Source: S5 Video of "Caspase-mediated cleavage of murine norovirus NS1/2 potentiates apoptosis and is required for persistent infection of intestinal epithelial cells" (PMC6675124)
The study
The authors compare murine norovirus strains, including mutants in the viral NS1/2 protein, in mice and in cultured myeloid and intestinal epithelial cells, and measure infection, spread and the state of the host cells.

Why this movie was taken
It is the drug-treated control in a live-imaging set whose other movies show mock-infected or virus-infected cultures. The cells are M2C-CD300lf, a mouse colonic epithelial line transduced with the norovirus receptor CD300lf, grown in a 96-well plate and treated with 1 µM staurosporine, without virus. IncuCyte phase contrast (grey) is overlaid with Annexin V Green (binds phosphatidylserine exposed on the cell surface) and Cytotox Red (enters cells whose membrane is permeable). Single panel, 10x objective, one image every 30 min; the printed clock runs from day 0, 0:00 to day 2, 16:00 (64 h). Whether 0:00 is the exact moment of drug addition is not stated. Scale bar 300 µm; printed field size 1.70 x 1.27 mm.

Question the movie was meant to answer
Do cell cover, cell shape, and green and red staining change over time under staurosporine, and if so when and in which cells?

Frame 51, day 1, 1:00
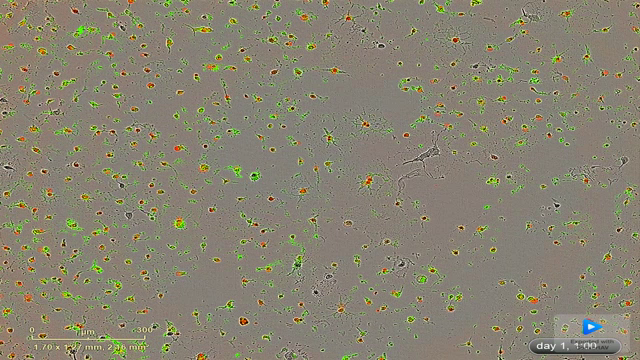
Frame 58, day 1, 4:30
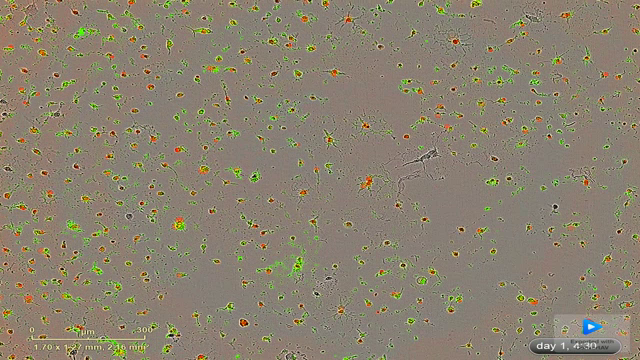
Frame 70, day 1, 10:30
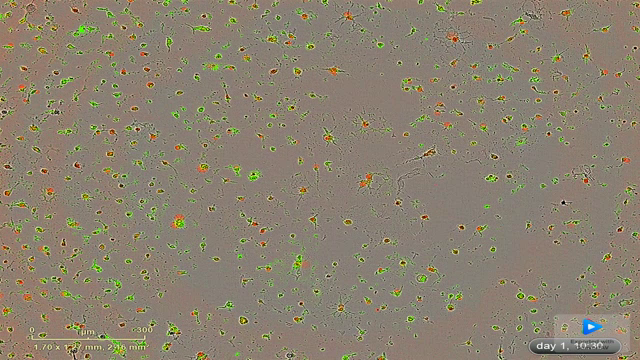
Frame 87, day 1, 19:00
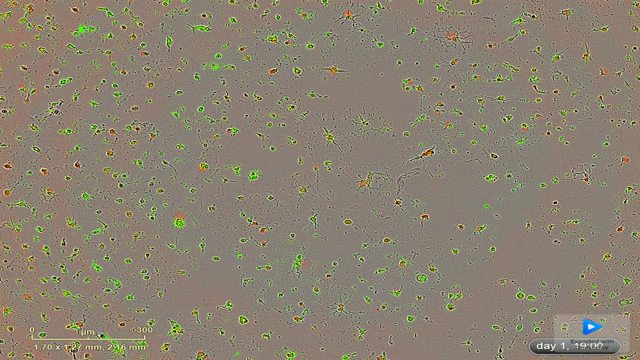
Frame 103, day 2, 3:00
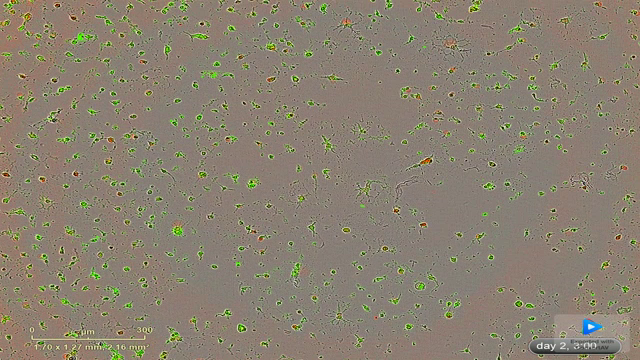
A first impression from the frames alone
Cytotox signal spreads as a one-sided fan along the rays of old starburst corpses, many hours after rupture. Seen: the dense-half starburst had a compact Cytotox core inside an Annexin V rim from about 7:00. From about day 1, 1:00 to 4:30 the Cytotox patch swells beyond the body, and by day 1, 11:00 to 19:00 it forms streaks fanning out on one side, then fades on day 2. A second rayed corpse carries its offset patch on a different side, which argues against a simple shift between channels. Known: membrane-impermeant dyes stain released nucleic acid as well as nuclei. Inference: chromatin may escape long after the membrane first leaks, through a local breach, and spread along the anchored retraction fibres. This would be a delayed second stage of corpse breakdown, and it would make Cytotox area a poor measure of cell number.

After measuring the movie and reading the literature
Dye patch emerges beside some drug-killed cells
In some drug-killed mouse gut cells, the dead-cell dye later swells out on one side as a rounded patch and then fades, which may be leftover nuclear material leaking out, but the material itself was not tested.

What the claim most needs, proof that the red patch is chromatin outside the cell, cannot be had from this movie. There is no DNA, histone, nuclease or membrane test, and no raw channels. What follows is about where the dye goes.

A staurosporine-killed cell shrinks, exposes phosphatidylserine and admits an impermeant nucleic-acid dye. The first reader saw the dye later leave the corpse. In the dense-half starburst a red core sits within a green rim to about frame 45; caps of red then appear above and to the left, peak near frames 58-70 and fade by 104. Red-dominant area grows from 84 to 705 µm² while green does not rise. Among the 20 largest candidates of 174 measured corpses, about 13 show a clear one-sided patch by eye. The delay after dye entry is at least 9 h in 6 of 13 and at least 19 h in 3 of 13; in one it is negative. So the long delay belongs to some corpses, not to corpses in general, and it is not limited to starbursts.

Offsets across 74 corpses share no direction, and red, green and phase register at zero shift, so a common channel shift is excluded. Local shifts were not measured.

Several results cut against a clean second stage. Red across the culture peaks together near frame 60. The median delay over all candidates is only 5.5 h, and random sites pass the patch threshold half as often as corpses do. In the dense starburst the body grew redder while the patch grew, so this is not a simple transfer. The central corpse had an early red burst at frame 18. Spread along rays is not supported; in the cleanest corpse red fills a round outline already present, like a ghost bleb, and may never leave the membrane.

Late loosening and leakage of nuclear material remains the best account, at about 0.55. Similar caps appear in one clump in S3; S1 and S2 are too crowded and mock S4 has too few red corpses.

Fig 10 plots the fall in staurosporine Cytotox area but shows images only to 12 h; Fig 9 does not bear on it. Slow DNA release after staurosporine or starvation is known (PMC4649531), as is apoptotic chromatin expulsion (PMC10042736). What is left is the delayed, one-sided patch in some epithelial corpses. It suggests caution in reading late Cytotox area as a corpse count.

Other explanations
1. Swelling or displacement of nuclear material inside a closed ghost bleb, with no true escape: 0.25. For: at x456,y40 red fills a pre-existing round outline. Against: patches elsewhere look diffuse, but 10x cannot separate the two.
2. Display, top-hat, codec or culture-wide dye effect as sole cause: 0.1. For: culture-wide peak near frames 59-61; several well-followed corpses peak at about 60-77 despite different death times; colour is block-compressed; a 20 µm top-hat was used for analysis. Against: candidate half-rises range from frame 17 to 74 and patches point different ways.
3. Rapid Padi4-type nuclear expulsion: 0.08. Fits the short-delay corpses; poor for the 6 of 13 delayed by 9 h or more. Not tested.
4. Channel shift or drift: 0.02. A common shift is excluded by a check and unaligned directions. The direction set includes neighbours, which would also randomise it; local shifts were not measured. Frame jumps near 103-106 and 127 are brief.
Not exclusive with these: guidance along retraction fibres, 0.05. No ray-scale match and published footprints lacked DNA (PMC12528690).

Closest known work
PMC4649531 (passages opened), nearest: dying HeLa cells imaged live with an impermeant DNA dye release DNA, evident after 5 h and continuing about 5 h; staurosporine also causes nucleosome release. Same: drug, dye logic, slow DNA release from an apoptotic-looking cell. Left as new: a one-sided patch beside mouse colonic epithelial corpses, in 6 of 13 clear cases 9 h or more after the dye entered.
PMC10042736 (passages opened): apoptotic tumour cells, including with staurosporine, expand and expel chromatin through Padi4. Differs: rapid expansion, H2B reporter.
PMC12528690 (passages opened): anchored apoptotic footprints, no DNA found in them. Explains rays, not the patch.
PMC6138659 (not opened): chromatin swelling drives neutrophil DNA release.

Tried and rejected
Automatic patch count (60 of 174 corpses reach 10 px): random sites pass at 12% against 26% under a common mask, so no prevalence. Off-body red fraction: failed its positive control, giving 1% at frame 61 where patches are plain, because red overlay darkens the blue channel used for the body mask; not used. Red-minus-green centroid over time: useful for the dense starburst, unstable for the second body because neighbours enter. Ray guidance: not supported. Searches in checks gave no closer match in the titles and openings shown. The call limit is spent, so a blinded count, a neighbour-free null and local registration were not done.

